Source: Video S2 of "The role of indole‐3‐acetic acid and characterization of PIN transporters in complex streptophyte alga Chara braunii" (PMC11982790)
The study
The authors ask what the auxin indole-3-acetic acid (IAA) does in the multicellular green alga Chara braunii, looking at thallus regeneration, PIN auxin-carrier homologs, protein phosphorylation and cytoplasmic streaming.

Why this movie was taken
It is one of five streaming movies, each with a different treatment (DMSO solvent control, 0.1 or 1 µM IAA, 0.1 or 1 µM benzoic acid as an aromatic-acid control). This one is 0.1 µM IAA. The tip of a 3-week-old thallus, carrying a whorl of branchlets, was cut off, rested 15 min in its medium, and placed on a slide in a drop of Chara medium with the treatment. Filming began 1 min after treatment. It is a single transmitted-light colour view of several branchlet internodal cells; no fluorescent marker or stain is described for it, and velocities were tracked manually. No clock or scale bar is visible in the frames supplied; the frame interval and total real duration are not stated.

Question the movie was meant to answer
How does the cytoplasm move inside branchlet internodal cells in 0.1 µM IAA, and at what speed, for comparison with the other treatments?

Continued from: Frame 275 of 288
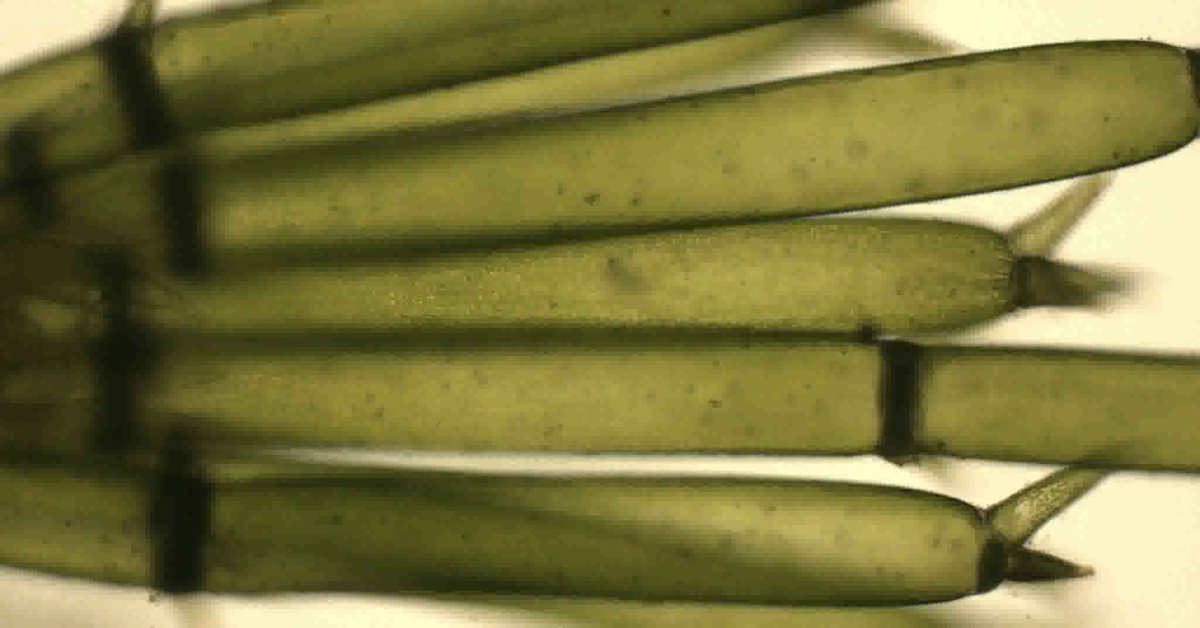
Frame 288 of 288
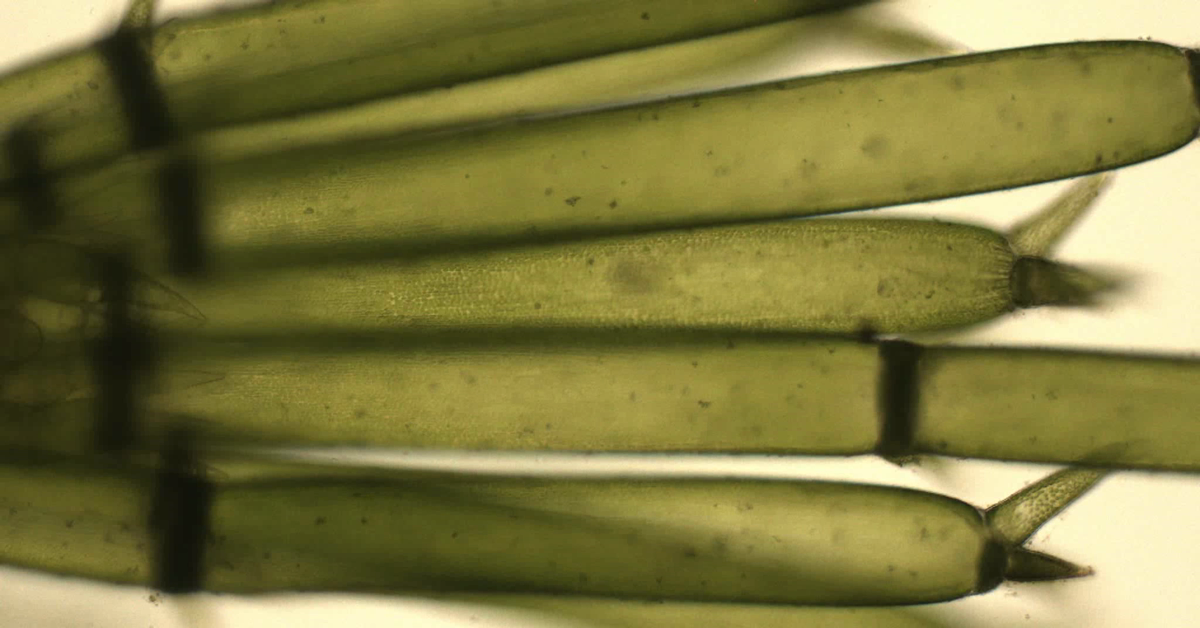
The actin–myosin system ends the movie still driving both limbs of the stream. In the branchlet above the pointed-tip middle one, the dark clump and its neighbour travel baseward at nearly constant spacing, while the large blurred body drifts tipward about as far. Other inclusions move tipward by well under half as much, as graded flow around a zero-flow level should make them. The specks that turned at this cell's tip continue baseward along the wall.

In the middle cell, the ragged cluster draws away baseward from the diffuse body, which shifts slightly tipward and looks rounder once the two have parted. The cluster has thus travelled about half the cell's length from the tip without stopping. Newer inclusions near the tip, among them a ragged clump, follow it baseward at similar speed, so the stream is still bringing material round.

In the branchlet below, specks cover from about two-thirds of the clump's distance up to the same distance. Chloroplast rows stand in place as compression eases, so the cortex looks intact. Streaming persists in 0.1 µM IAA without an evident change of pace; whether IAA sets that speed needs the DMSO and benzoic acid movies.

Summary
In characean internodes, myosin XI moving along cortical actin bundles drags the endoplasm around a large vacuole, past files of anchored chloroplasts that stay still. Real times are unknown, so I give frame numbers. From frame 1 to 288, specks in four branchlets moved toward the stem node with no visible stall or surge. Both limbs of the stream were visible from the start in the second pointed-tip branchlet: baseward along one flank, tipward along the other, with nearly still inclusions between. The branchlet above the pointed-tip middle one also carried tipward marks from the start.

Specks rounded the cell end in the second pointed-tip branchlet (frames 125–174, and again about 225–261) and in the branchlet above the middle one (about 211–261). In the branchlet below, another turned at the basal end of the next cell (about 175–224). In the middle cell, a ragged cluster came into focus at the tip by frames 66–91 and ran baseward until it passed over the diffuse body (265–288). That body moved baseward until about frame 100, nearly stopped, then drifted tipward past its starting position. The cells looked intact throughout.

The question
The movie answers the question partly. In 0.1 µM IAA the cytoplasm streams rotationally, with two opposed limbs that turn at the cell ends and move at similar speeds. Speed in absolute units remains unanswered, because the frames have no scale or time interval; other work gives about 70 µm/s for *C. braunii* (PMC8872768). Speeds differ several-fold within one cell, while the fastest particles are about equally fast in the different branchlets, so no cell stands out. No change of pace was evident, but there is no pre-treatment record. If scale and frame interval are the same, the fastest particles here moved about 7% faster than in the DMSO movie and about 10% slower than in the 1 µM IAA movie. With one specimen each and a much larger spread between particles, that is no evidence for an IAA effect.

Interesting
1. The middle cell's diffuse body reverses (baseward to about frame 100, tipward from about 125) while the stream does not. It may have crossed the zero-flow level in the vacuole, whose velocity profile has been described as sigmoidal (PMC4690613). The reversal is clear; the cause is only probable. Focal stacks over time, or tracer beads in the vacuole, would map flow against depth.

2. Neighbouring particles keep unequal speeds (frames 45–161, 225–261), and a speck group in the branchlet below shears out of shape (115–161). Flow position probably explains this better than uneven motor activity, since speed in the second pointed-tip branchlet grades from baseward through zero to tipward across the cell. Tracking particle depth and size alongside labelled actin would test it.

3. Baseward flow dominates the visible face here, whereas tipward flow dominates in the DMSO movie. The face in view probably decides this more than the treatment. In characeans the direction follows the fixed chloroplast rows and is related to the development of the whole plant (PMC4958633). Mapping both limbs and the neutral zones in whole whorls, with and without IAA, would test this.

